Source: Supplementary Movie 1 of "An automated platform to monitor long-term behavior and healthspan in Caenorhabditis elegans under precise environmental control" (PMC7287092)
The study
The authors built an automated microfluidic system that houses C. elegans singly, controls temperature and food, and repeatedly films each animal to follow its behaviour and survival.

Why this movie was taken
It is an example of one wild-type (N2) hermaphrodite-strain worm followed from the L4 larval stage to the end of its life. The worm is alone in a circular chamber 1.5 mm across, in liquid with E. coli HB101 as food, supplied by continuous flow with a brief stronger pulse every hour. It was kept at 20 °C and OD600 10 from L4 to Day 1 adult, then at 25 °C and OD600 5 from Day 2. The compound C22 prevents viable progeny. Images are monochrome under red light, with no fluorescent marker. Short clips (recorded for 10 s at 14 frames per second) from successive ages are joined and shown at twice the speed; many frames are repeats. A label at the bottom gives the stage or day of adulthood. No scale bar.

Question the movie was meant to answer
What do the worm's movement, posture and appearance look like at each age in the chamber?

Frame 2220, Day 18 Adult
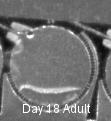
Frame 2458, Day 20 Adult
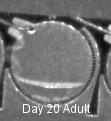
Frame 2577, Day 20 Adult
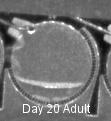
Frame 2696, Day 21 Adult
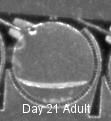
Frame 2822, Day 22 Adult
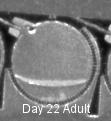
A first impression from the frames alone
Body lengthens over several days as movement ends, apparently stepwise and not in one jump. Seen: against the 1.5 mm chamber, visible length is roughly 1.1-1.15 mm on Day 18, about 1.2 mm on Day 20 and about 1.3 mm on Days 21-23, with no further clear gain by Day 24. The last visible muscle activity (Day 19) falls at the start of this rise. Established: shrinkage before death followed by expansion at death has been described (PMC9524676). Inference: the lengthening may be loss of muscle tone plus swelling, spread over about two days, and could date death better than stillness does. Hooked ends, wall overlap and focus limit the precision.

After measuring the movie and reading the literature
Dying worm lengthens back after late shrinkage
This ageing worm shrank in its last moving days, then became about a tenth longer between two daily recordings as movement stopped; three other worms clearly did much the same, which matches the known expansion of nematodes around death.

The first reader saw this worm lengthen between Days 18 and 23 and suggested a change spread over several days. The lengthening is there; the stepwise timing is not established. Two limits come first: no marker shows when the worm died, and there is one short clip per day.

The image scale is constant. Traced with its hooked tip, the worm was 67–70 pixels long on Days 8–11, 68–70 on Days 14–16, and about 63 on Days 18 and 19. It was 70.6 on Day 20, peaked at 74.5 on Day 22 and was 71.5 on Day 24. The step from Day 19 to Day 20 is 5.5–7.9 pixels (9–12%) at three thresholds, and a second tracer agrees. Later gains are near the error and partly reversed. One jump with an uncertain tail describes the data as well as a staircase does. Much of it is a return to the earlier adult length.

Size alone does not make the jump special. Living worms also differed by 5–8 pixels between days. What distinguishes it is its place at the end of movement and its persistence. Clear movement is seen on Days 17 and 18, slight movement on Day 19, and none from Day 20.

Of five other movies, three show a clear rise into a lasting longer state: a wild-type worm in the same conditions, a wild-type worm on less food, and a daf-16 worm. A fourth is ambiguous, because the wall hides an end on the short days and the worm had been nearly as long while moving. The fifth is hidden by bacteria. Movies 1 and 3 share the Day 19–20 step, but the other two rise on Days 13–14 and 18–19, which argues against one device-wide event. The timing is not identical: in Movie 3 the worm was already still, and still short, one day before it lengthened.

A Lifespan Machine study describes this sequence, size falling until death, rising rapidly, levelling off and declining, and already uses the rise to date death in worms that have stopped moving. Another describes contraction at death and recovery, perhaps through osmotic swelling. I found no body length at death in the source text, Figs 1–4 and 6, or the supplements examined.

Seen: shortening, lengthening and loss of movement. Untested: the moment of death and the cause. The worm does not become thinner, which leans towards swelling, but width is too coarse to decide.

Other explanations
1. Return to normal length after a passing posture-related shortening, not a death event (about 8%). For: living worms vary as much; D20–24 is only 1–5 px above D8–11. Against: no later reversal to the short state in any of the 4 clear animals, and the worm is still throughout.

2. Wall, hooked tip or focus errors as the whole cause (about 5%). For: thresholds move D20 by about 5 px, and wall contact spoils Movie 2. Against: on D18 the hook is traced and both ends seen at 63 px, versus 71–74 px with both ends seen on D21–24.

3. Slow post-mortem lengthening over several days, additional to the jump (about 7%; not exclusive). For: Movie 1 D20–22 and Movie 3 D20–24 gain 3–4 px. Against: near the error, reversed by D24 in Movie 1, absent in daf-16.

4. Device-wide medium change at D20 (about 2%). For: Movies 1 and 3 share the D19–20 step. Against: Movie 10 lengthens at D13–14 and Movie 7 at D18–19, though they may be from other runs.

5. Zoom change: rejected.

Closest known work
Nearest: PMC9524676 (passages opened). Lifespan Machine: apparent body size decreases until death, rises rapidly, plateaus and decreases; expansion is used to date death, including worms alive but not moving. Same: the order of events and its relation to lost movement. Differs: other imaging set-up and apparent size rather than midline length in liquid chambers.

PMC5863043 (passages opened): transient body-length reduction at death, smaller and not universal in old age, then recovery, with osmotic swelling proposed as a possible driver. Differs: time-resolved killing assays; a brief contraction cannot be seen in daily clips. It cites Stroustrup et al. 2013, not opened.

Left as new: only that the change is visible in these microfluidic movies; nothing about its biology.

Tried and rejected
First tracer cut off hooked tips on Day 18; replaced by hand-seeded midlines. Threshold 0.3 lengths near walls were inflated (Movie 1 D15, 75.5 px). Movie 3 D11 (71.8 px) was flagged because the coiled tip meets the extended trace, so it was not used. Zoom change rejected. Calendar-day effect not supported. My first version said 4 of 5 movies repeat and that each lengthens at its last movement; Movie 2 is now counted as ambiguous and the timing statement narrowed.

